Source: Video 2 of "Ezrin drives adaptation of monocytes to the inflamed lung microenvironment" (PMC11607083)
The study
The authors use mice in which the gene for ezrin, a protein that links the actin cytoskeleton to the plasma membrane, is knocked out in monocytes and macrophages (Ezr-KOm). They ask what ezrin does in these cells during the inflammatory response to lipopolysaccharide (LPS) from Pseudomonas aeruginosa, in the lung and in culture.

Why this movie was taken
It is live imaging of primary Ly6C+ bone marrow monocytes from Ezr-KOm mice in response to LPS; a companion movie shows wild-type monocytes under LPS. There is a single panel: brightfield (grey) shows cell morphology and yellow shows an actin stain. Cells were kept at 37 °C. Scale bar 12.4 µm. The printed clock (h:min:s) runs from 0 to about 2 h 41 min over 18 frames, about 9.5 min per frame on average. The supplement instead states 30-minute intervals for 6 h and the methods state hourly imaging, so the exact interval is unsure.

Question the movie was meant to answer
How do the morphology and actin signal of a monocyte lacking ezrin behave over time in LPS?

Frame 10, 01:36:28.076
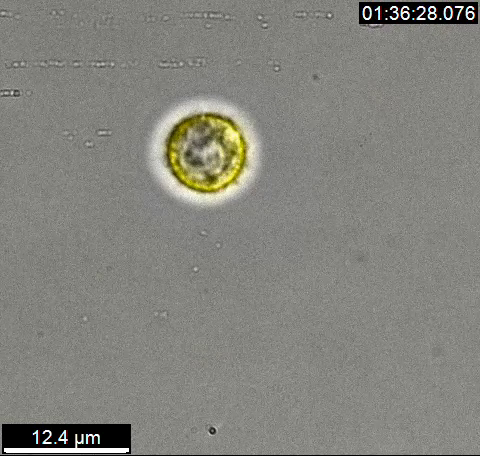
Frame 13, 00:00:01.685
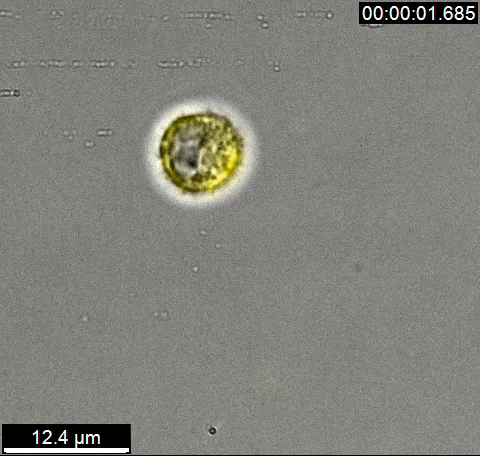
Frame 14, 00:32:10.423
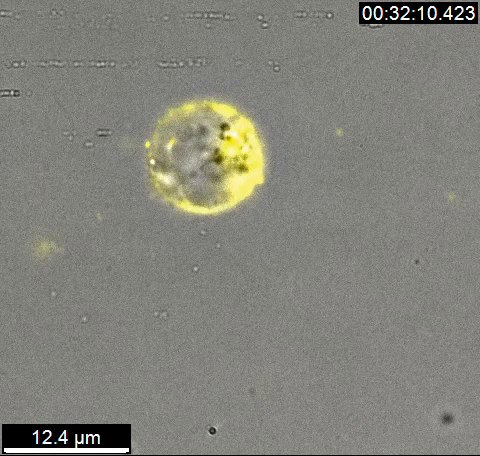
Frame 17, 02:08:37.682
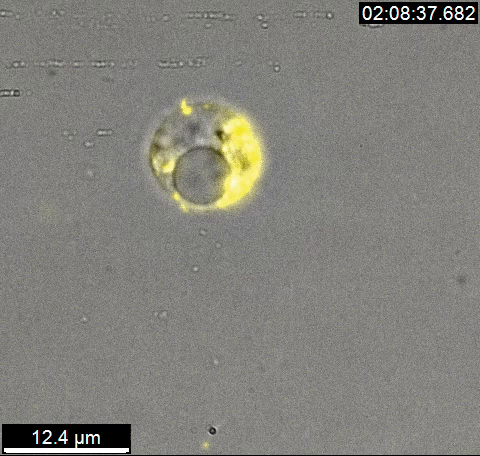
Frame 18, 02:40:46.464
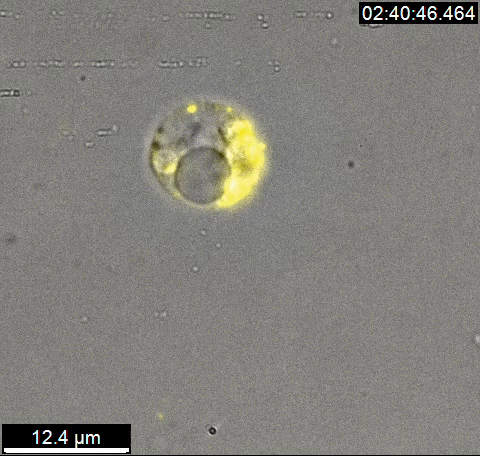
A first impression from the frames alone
Abrupt, nearly symmetrical enlargement with loss of refractility and a jump in actin stain, without protrusion. Frames: between two consecutive images the cell widens from about 8 to 11 µm. It loses its bright halo and becomes pale and smooth-edged, and stain rises strongly, most of all on one flank. No lamellipodium is visible before or after, and the cell centre hardly moves. Established: lytic death typically gives swelling, loss of phase contrast and dye entry. Inference: membrane failure or osmotic swelling fits better than spreading. Complete, nearly isotropic spreading is the living alternative. One cell cannot tie this to ezrin loss, LPS or illumination.

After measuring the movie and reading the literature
An ezrin-lacking monocyte suddenly swells and probably bursts
Within one frame interval, one round immune cell lacking ezrin widened by a third and lost its bright outline and even actin ring, which most likely is the "bursting" death that the authors themselves report.

Whether the membrane failed was not tested: there is no impermeant dye or depth reading, and this is one cell. Within that limit the event is clear. For thirteen frames the monocyte stays round, 8.7-9.2 µm wide, with a bright halo and a stained rim. In frame 14 it is 12.2 µm wide, almost equally in all directions; halo pixels drop from 1548 to 101 and internal contrast falls by over a third. Debris neither moves nor blurs and the clock reset lies one frame earlier, so this is not a focus, drift or splice artefact.

The stain change is narrower than first described. Total signal rises about 1.75-fold, but the mean per area is flat and the centre becomes dimmer. Signal concentrates and clips on the right flank and is later lost from the left. That is redistribution over a larger outline, not visible flooding of the cell, so it does not show dye entry.

What follows supports death. An unstained sphere of about 5.4 µm with a complete rim is present in 4 of 4 later frames and in none of 31 control frames; the interior becomes more static than in any earlier or wild-type step in 3 of 4 steps; and the outline shrinks to 11.2 µm. I infer lytic-type death at about 88%, with a rounded nucleus or possibly a vacuole inside. Macrophage pyroptosis shows a similar order, though with smaller swelling, and swelling with rupture is the label-free mark of lytic death. Flattening may contribute to the width. The programme cannot be named.

The wild-type companion cell (0 of 1) neither swells nor loses its halo, though its stain rises about 13.5-fold, so stain rise alone is not a death sign. One cell per genotype cannot link the event to ezrin, LPS or light.

The source paper already reports it: "blebbing and bursting of monocytes resulting in cell death", citing this video, with counts in Fig. 7D and caspase-3/7 in Fig. 7E. The graphical abstract draws a blebbing, fragmenting cell, whereas this example shows swelling and no sampled blebbing; blebs between frames, or secondary necrosis, would reconcile them. The S9C picture could not be opened. The printed clocks also suggest about 10.7 min per frame rather than 30, an inference from their offsets. Macrophages lacking all three ERM proteins keep normal cortex mechanics, so a weak cortex is not an established cause. Overall: real, probably well interpreted, already reported, low interest.

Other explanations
Isotropic living spreading, about 6%. For: area rises at constant mean stain, and a flattened cell loses its halo. Against: smooth rim, broken stain ring, subsequent shrinkage, more static interior, no ruffles.
Live reversible swelling or a giant vacuole, about 5%. For: the sphere could be a vacuole. Against: no recovery in frames 14-18 and whole-cell contrast loss. The movie ends too soon to exclude it fully.
Focus shift, drift, splice or display change, about 1%. Against: fixed, equally sharp debris; unchanged background; new structures persist.
Causes, a separate question and untested here: ezrin loss with LPS is supported only by the authors' population counts. Light or dye toxicity is not excluded; the wild-type cell survived similar imaging, but its displayed stain was much weaker for most of the movie and display scaling between movies is unknown. Secondary necrosis after apoptosis would fit the authors' caspase-3/7 data.

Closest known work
Nearest: PMC11607083 (source, opened): same movie, reports bursting and counts deaths. Left as new: only a single-cell description (n = 1) of the sequence.
PMC6294780 (passages opened): macrophage pyroptosis with swelling, rupture, nuclear rounding, contraction. Same order; differs in inflammasome trigger, volume readout and death dye.
PMC6994697 (passages opened): separates lytic death (swelling, rupture) from blebbing apoptosis without labels in prostate epithelial lines. Our cell resembles the lytic class.
PMC11535515 (passages opened): macrophages or progenitors lacking ezrin, radixin and moesin show normal cortex mechanics and bleb dynamics. Cautions against a simple weak-cortex cause; no matching LPS death assay in what was read.
PMC4592969 (opening seen only): ezrin regulates membrane tension in epithelial cells.

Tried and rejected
Drift, focus and splice: rejected. File as repeated time points or z-slices: cell position advances steadily and neighbours generally match better than frames six apart; across the event itself the two are similar (0.35 against 0.33), as expected if the cell changed.
My first claim that the raw frame correlation of 0.76-0.93 marks a frozen cell was withdrawn: the wild-type cell reaches 0.76-0.93 too. The registered interior test replaced it.
"Sphere stays put" was softened: it and the cell shift about 0.8 µm between frames 15 and 16.
"Jump in stain" as dye entry: not supported (mean flat, centre falls). Stain rise alone as a death sign: rejected, since thresholded wild-type stain rises about 13.5-fold without swelling.
Halo-inclusive diameters, off-centre sector values in frames 1-3 and the frame-14 sphere fit were discarded. Seven searches found no other ezrin-loss lysis study.

